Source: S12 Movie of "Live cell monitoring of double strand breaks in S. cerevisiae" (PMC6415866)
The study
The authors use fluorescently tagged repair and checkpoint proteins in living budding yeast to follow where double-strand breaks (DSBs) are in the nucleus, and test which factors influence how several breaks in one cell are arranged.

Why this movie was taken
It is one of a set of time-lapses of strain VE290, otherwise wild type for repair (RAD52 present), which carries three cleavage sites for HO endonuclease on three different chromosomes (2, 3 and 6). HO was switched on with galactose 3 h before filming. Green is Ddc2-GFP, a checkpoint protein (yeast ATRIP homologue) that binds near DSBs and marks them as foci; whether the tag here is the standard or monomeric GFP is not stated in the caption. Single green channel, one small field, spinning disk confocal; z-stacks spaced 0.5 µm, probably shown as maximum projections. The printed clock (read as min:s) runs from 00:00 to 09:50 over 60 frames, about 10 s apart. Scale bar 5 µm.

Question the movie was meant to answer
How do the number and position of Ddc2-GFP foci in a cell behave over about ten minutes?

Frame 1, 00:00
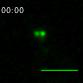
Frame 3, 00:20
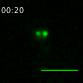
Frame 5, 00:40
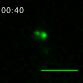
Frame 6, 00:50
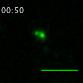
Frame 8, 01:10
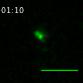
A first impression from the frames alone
One break site sweeps about 150° around the other, almost all one way, while the spacing shrinks. Seen: the line from the dimmer to the brighter focus starts level, tilts by about 40° at 01:10 and 70° at 01:30, and passes upright by 02:40. It reaches roughly 145-155° by 03:00-03:10, with only small reversals. Spacing falls over the same period from 0.8-0.95 to about 0.5-0.65 µm. The notes report separate turns but not this total. Inference: a long turn in one direction before joining suggests a winding or tethered approach, or a slowly rotating nucleus, rather than a simple head-on encounter. Around 20 random steps of this size could also drift far one way. The two foci match in brightness near 02:20, so their identity is assumed there. The orientation of the line, taken modulo 180°, does not need that assumption.

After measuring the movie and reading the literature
One broken-DNA spot slides past another before merging
In the one yeast nucleus filmed here, a bright spot marking broken DNA crosses the nucleus and passes a second, slower spot before they blur into one; this turns the line between them by about 140 degrees, and does not require the breaks to wind round each other or the nucleus to spin in the image plane.

Three chromosomes are cut in this yeast cell, and Ddc2-GFP shows two bright break foci that blur into one after about three minutes. The first reader saw the line between them turn by about 150°, nearly all one way, and suggested winding, a tether or a slowly turning nucleus. Everything below rests on one pair in one cell. There is no depth, nuclear marker or drug, so the cause is untested.

The turn is real. It is 138° by two-spot fits and 141° by a fit-free axis, over 190 s, with 16 of 19 steps forward. It comes as about 81° in frames 4-11, a stall, then about 64° in frames 14-20. Spacing falls from 0.88 to 0.56 µm by frames 9-14 and is then flat. Just after frame 20 the line falls back to 107-115°, in weaker fits.

Most of the turn is one focus moving. The bright focus contributes 122°. In the first bout it crosses 0.86 µm while the other shifts 0.12 µm, and a straight chord past the other predicts 75° of the 81°. A line between a slow object and a passer-by must swing, so winding is not needed. In the second bout both foci move.

In-plane spinning of the nucleus is rejected: it would carry the second focus 0.53-0.75 µm from where it is. Rotation out of the plane fits poorly but stays possible.

Whether the mobile focus was directed is undecided. Its net travel is not exceptional for its steps (P = 0.25; 0.053 in the first bout, a chosen window), and successive angular steps are not positively correlated (-0.16). Against chance, simulated pairs turn this far in about 6% of runs, under 1% if always resolved, and a sign-flip test gives P = 0.008, or 0.02-0.03 thinned; those values ignore that the cell, pair and end frame were selected.

No comparable turn appears in 0 of 5 other movies, of which only two allow the measurement: S4 ranges over 5° and S13 wobbles over 65°. S7 has mostly one focus, and S1 and S2 could not be linked. Eight movies were not opened.

The paper already reports foci that change position, merge and part without Rad52 or microtubules; I found no angle analysis in it. Directional break motion is known in yeast, as are fusing repair foci. What is added is one measured turn and a plain geometric account of it.

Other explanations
(1) In-plane nuclear rotation: rejected in this cell. It would put the second focus 0.53-0.75 µm from its observed place, and rigid rotation cannot change the spacing. The haze centroid moves under 0.1 µm in frames 1-20, but the bright foci weigh on that mask, so it is weak support (it later drifts about 0.2 µm). About 2%. (2) Out-of-plane nuclear rotation: test cannot be completed without z or a pore marker. The best rigid 3D fit leaves 0.067 µm² in the dot product for frames 1-14 and 0.10 for 1-20, against an inferred noise near 0.025, and needs the relative depth sign to flip between frames 6 and 7. Disfavoured, not excluded. About 9%. (3) Winding or tethered approach: not required. Spacing is flat in the second half, and the angle falls back 25-30° after the peak. For it: 16 of 19 steps go one way and the low P values of a check. About 6%. (4) Unbiased diffusion: a way to produce the pass, contained in the best explanation. The angle test disfavours it, the displacement test does not. (5) Tracking or compression artefact: a fit-free axis agrees in all 20 frames. About 2%. (6) Identity exchange or a third break hidden under a focus: three breaks exist and a faint third spot appears lower right in later frames. About 3%.

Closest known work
Nearest: PMC6415866 (source; opened, passages and Figs 1, 2, 6, S1, S2): same movie and event class, Ddc2 foci that change position, merge and part, independent of Rad52 and microtubules. Left as new: only the measured 138° turn and the pass-by geometry in one cell. PMC6028458 (opened, passages): yeast Rad52-marked breaks show non-linear directional motion, by turning-angle distribution after alignment to Nup49; there single breaks relative to the nucleus, and dependent on Kar3 and nuclear microtubules; here one pair, unaligned, direction not established. PMC7000754 (opened, passages): Rad52 foci fuse with help from small nuclear microtubule filaments; same outcome, other marker and damage; no approach angle in the passages read. PMC7481375 (opened, passages): review of mixed directed and confined damage-site tracks, noting nuclear rotation in yeast; general background. PMC7924958 (opened, passages): two-break Rad52 foci have the size expected from fusion; no approach paths in the passages read. PMC12325611 and PMC8944930 (search openings only, not opened): actin-dependent break mobility; 3D tracking of locus pairs in meiosis.

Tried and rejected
In-plane rotation (rejected). Rigid 3D rotation with free depths (poor fit, not excluded). Directed travel of the mobile focus: not established, P = 0.25 for frames 1-20 and 0.053 for 4-11; this withdraws my earlier statement that some persistence is likely. Unbiased-walk simulation in a sphere of 0.75 or 0.85 µm radius (rare), approximate because depth, noise and chromatin subdiffusion are assumed. A chord test that moves both foci along straight lines was discarded as circular, since it reproduces the observed end angles by construction. S13 frames 1-12 fits unstable and not used. S1 and S2 peaks not linkable. Main-movie frames 22 and 25-28 not separable into the same two foci.

